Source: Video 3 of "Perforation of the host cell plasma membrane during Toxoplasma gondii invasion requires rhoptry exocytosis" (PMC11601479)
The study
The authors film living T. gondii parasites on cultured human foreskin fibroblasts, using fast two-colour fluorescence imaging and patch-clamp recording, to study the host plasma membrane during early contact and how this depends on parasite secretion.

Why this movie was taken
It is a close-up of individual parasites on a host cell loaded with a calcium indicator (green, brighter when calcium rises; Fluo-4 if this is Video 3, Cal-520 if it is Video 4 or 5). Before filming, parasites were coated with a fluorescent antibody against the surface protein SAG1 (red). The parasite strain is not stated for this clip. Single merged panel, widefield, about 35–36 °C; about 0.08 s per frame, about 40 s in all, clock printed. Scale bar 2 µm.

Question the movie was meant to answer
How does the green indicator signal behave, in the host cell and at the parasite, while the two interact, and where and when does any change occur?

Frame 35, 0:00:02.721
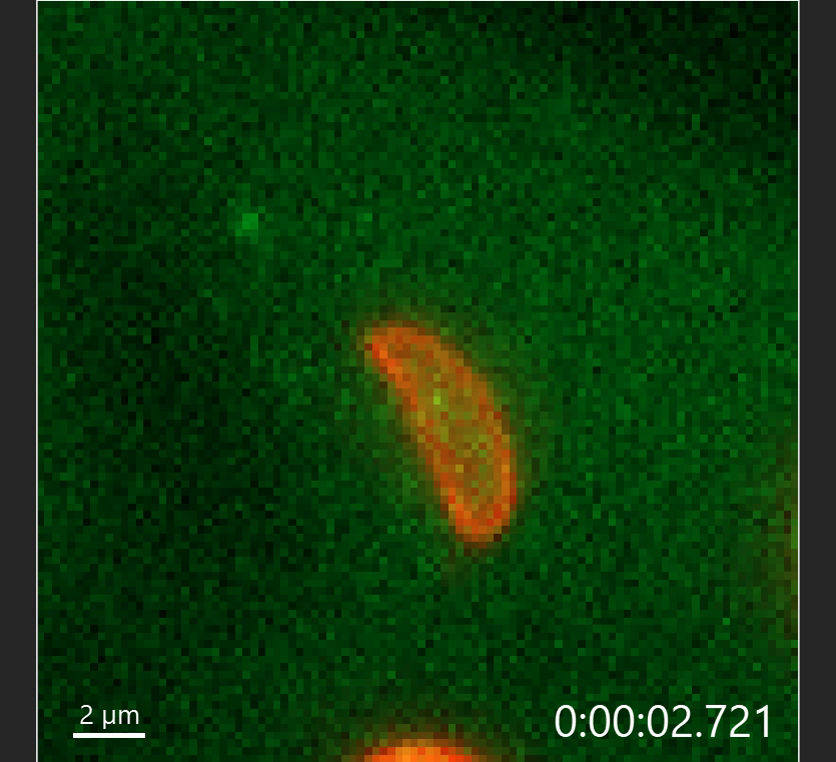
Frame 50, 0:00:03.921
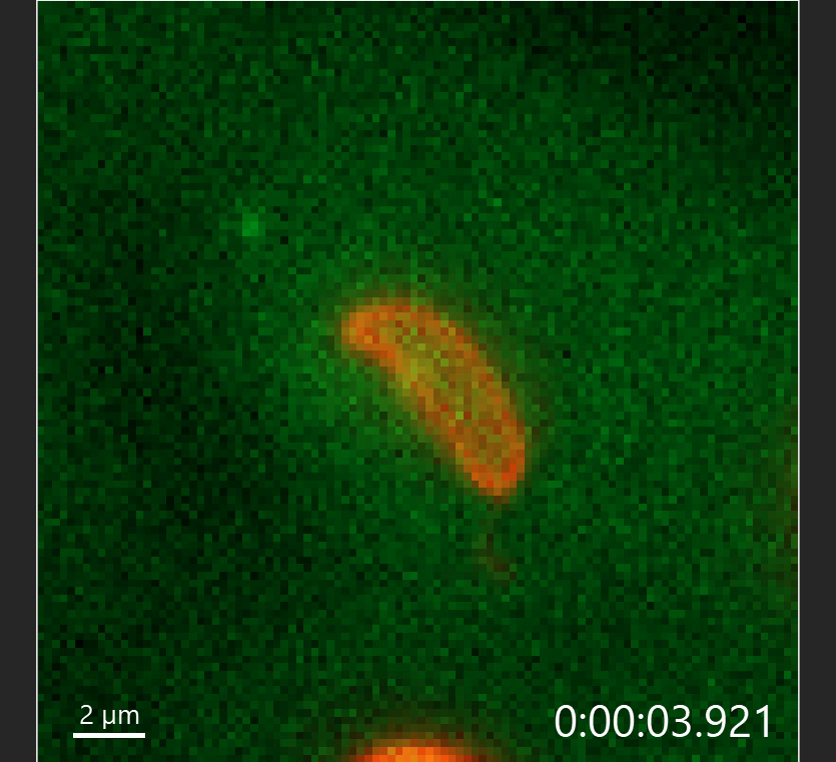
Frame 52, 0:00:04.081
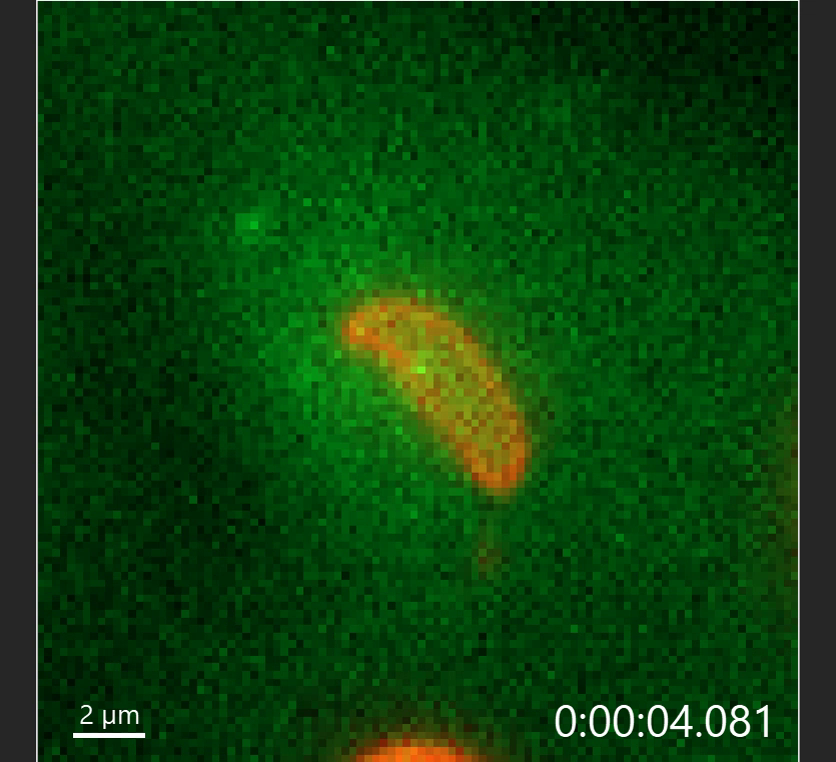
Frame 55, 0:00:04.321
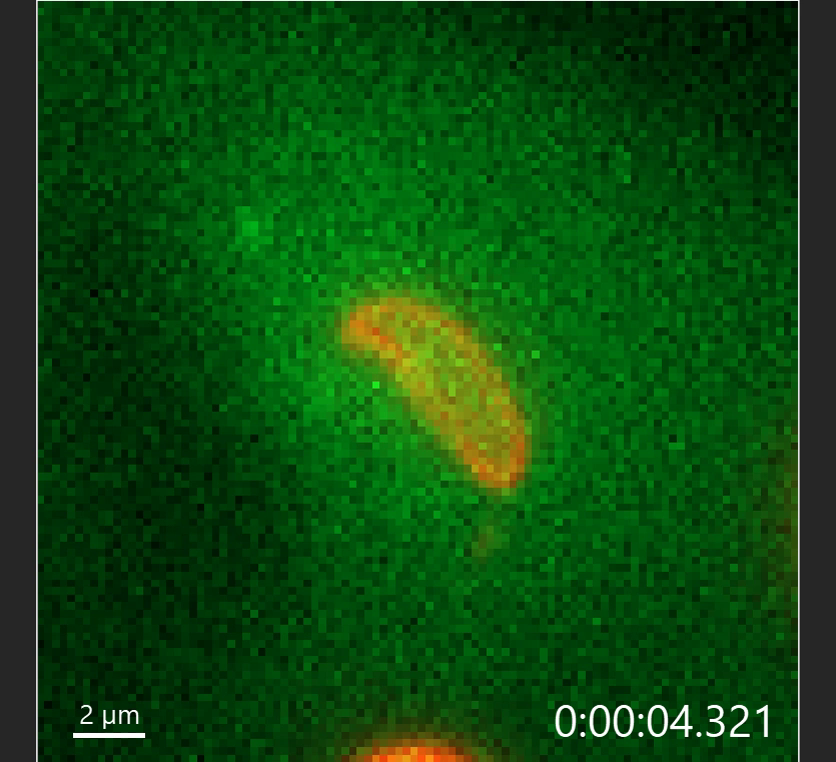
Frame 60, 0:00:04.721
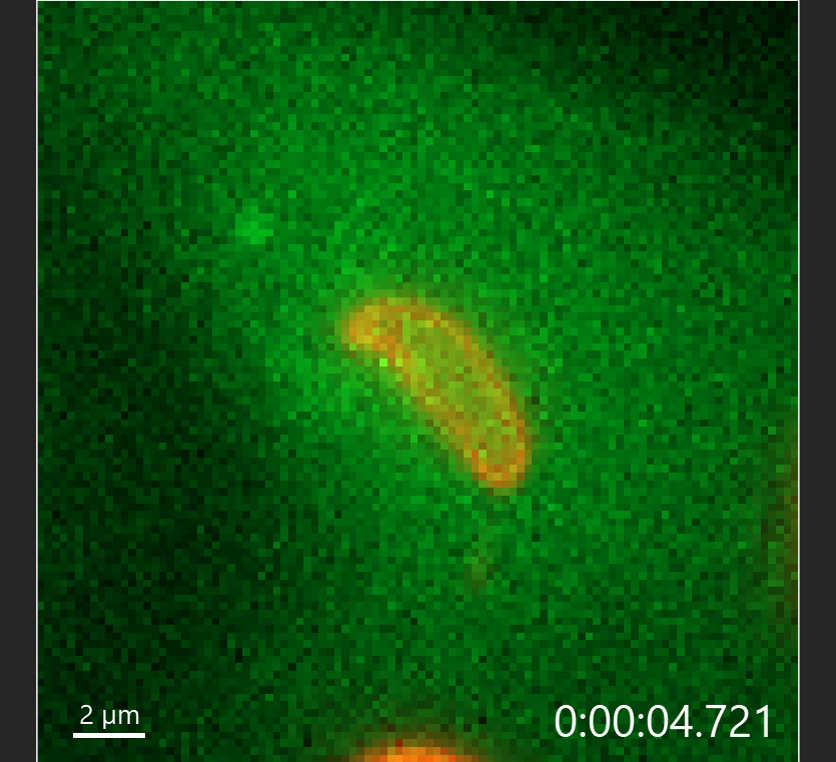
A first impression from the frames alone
The host signal spreads and peaks almost together across the cell, too evenly for simple diffusion from one small hole. Seen: a clear rise reaches about 10 µm within about 0.4 s of onset and beyond 12 µm within 0.8 s. Peaks everywhere fall within roughly half a second, while near-contact signal is still rising or holding. Established: calcium bound to dye and buffers diffuses slowly over such distances, and a point source should give a peak delay that grows with distance. Inference: host stores may amplify a small local trigger, or the source may be several µm wide along the contact. Indicator saturation near the contact would also flatten the gradient, so the mechanism is open.

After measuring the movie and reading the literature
Broad host calcium flash: late dye limit or stores
In this one event the host's calcium flash starts at a single spot by the parasite and reaches distant parts later, yet ends up more even than a simple leak explains; either the dye is near its limit or the host adds calcium of its own, and the paper already reports such broad flashes as rare aberrant events.

A Toxoplasma parasite presses its front end on a fibroblast and the host's calcium indicator flashes. The reader thought the flash spread too evenly for diffusion from one hole.

First, what cannot be settled: this is one event, and the tests that separate dye limits from host stores (low-affinity dye, emptied stores) cannot be run on it.

Seen: the flash starts as a 2-µm spot and is detectable 12 µm away within about 0.3 s. It is not simultaneous: half-rise climbs from 0.07 to 0.70 s over 14 µm, and peaks from 0.96 to 2.00 s. It is, however, flat and long, falling two-fold and lasting about 4 s. In 3 of 3 ordinary invasions measured the signal also starts at the tip with growing delay, but falls 3.5- to 8-fold and lasts 0.5-1.9 s.

I first thought a longer-lasting leak was enough. A control-calibrated test says otherwise. A linear point source with D of 50 µm2/s fits 2 of 2 ordinary events (R2 0.973 and 0.960). Here it fits the first 0.16 s (0.973) and then fails progressively, to 0.862. Observed widening also outpaces such models. So the reader is right that simple linear diffusion falls short, in this event.

Two repairs work equally well. If the dye tops out at four times its resting brightness, one diffusing source gives 0.987; an extra cell-wide source gives 0.989, with a share of 0.57 that lags the local entry by about 0.4 s. Against the first, the ceiling is low for Fluo-4 and does not suit Video 3 with the same dye. Against the second, the term is generic and could absorb haze or thickness error, and the paper's transients vanish without external calcium. That test would also remove influx-triggered release and was not shown for aberrant events. I put compression at about 50% and distributed release at about 30%.

The clip is almost certainly Supplementary Video 2: its neighbours match Videos 1 and 3 and this parasite does not invade within the clip. The authors report such NdP1-depleted events as about ten times broader and twice as bright (Supp. Fig. 7), as does the published version. Fig. 5C counts them. The breadth is therefore theirs. What remains new is small: the delay profile and the failure of linear diffusion in one event, cause untested.

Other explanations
1. Distributed release, e.g. from host stores triggered by influx (about 30%).
For: point plus cell-wide source gives R2 0.989 at D = 50 with a cell-wide share of 0.57 (0.44 at D = 80). That share is 0.00 in Video 4 and 0.18 falling to 0.00 in Video 3. The fitted cell-wide term lags the point term, peaking about 0.4 s later.
Against: the term is generic and may absorb haze, thickness error or compression; no secondary foci seen; transients scale with external calcium and vanish without it (Fig. 2E,F). That test also abolishes influx-triggered release, and was not shown for aberrant events.

2. Plain linear diffusion with effectively faster transport, or wrong thickness map and widefield haze (about 15%).
For: R2 rises with D in this event (0.940 at 80), and 0.98 when each region's amplitude is free.
Against: D above 60 exceeds cited 10-50 µm2/s, and controls do not gain above 50-80.

3. Source several µm wide (about 5%).
For: fits often prefer sigma 2-2.6 µm.
Against: first-frame width 2.1 µm, as in controls.

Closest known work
- NEAREST: PMC11601479 (source, opened) and its published version PMC12549874 (opened). Same aberrant transient (Fig. EV4, Movie EV2). The published version adds that ordinary transients start at the tip and spread radially (Fig. EV3C-F). Left as new: ring-by-ring delays and, in this one event, the shortfall of a linear point source that suffices in two ordinary events.
- PMC12549902 (companion, opened): conductance transients last 322 ± 219 ms in WT and 374 ± 203 ms without RON2; not NdP1.
- PMC7895973 (opened): laser wounds in MCF7 cells, influx-diffusion model, D = 27 µm2/s, signal penetrating about 15-17 µm; no parasite.
- PMC11550887 (searched): no match, not used.

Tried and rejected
- My first conclusion, that a long-lasting point source under linear diffusion explains the evenness: rejected after checks.
- Equal early spread rate (about 22 µm2/s here, 21-29 in Videos 3, 4) as proof of equal mechanism: withdrawn, since sustained-source models widen more slowly than observed.
- Strict 2D fits with other thickness maps: R2 0.78-0.90 here, D running to the grid edge.
- Peak time as the test of diffusion: plateaus make it weak.
- Video 5 (every second frame) and isotropic widths in Video 1 (narrow process): not used for fits.
- Searches for store amplification in parasite or pore-triggered influx: no match.

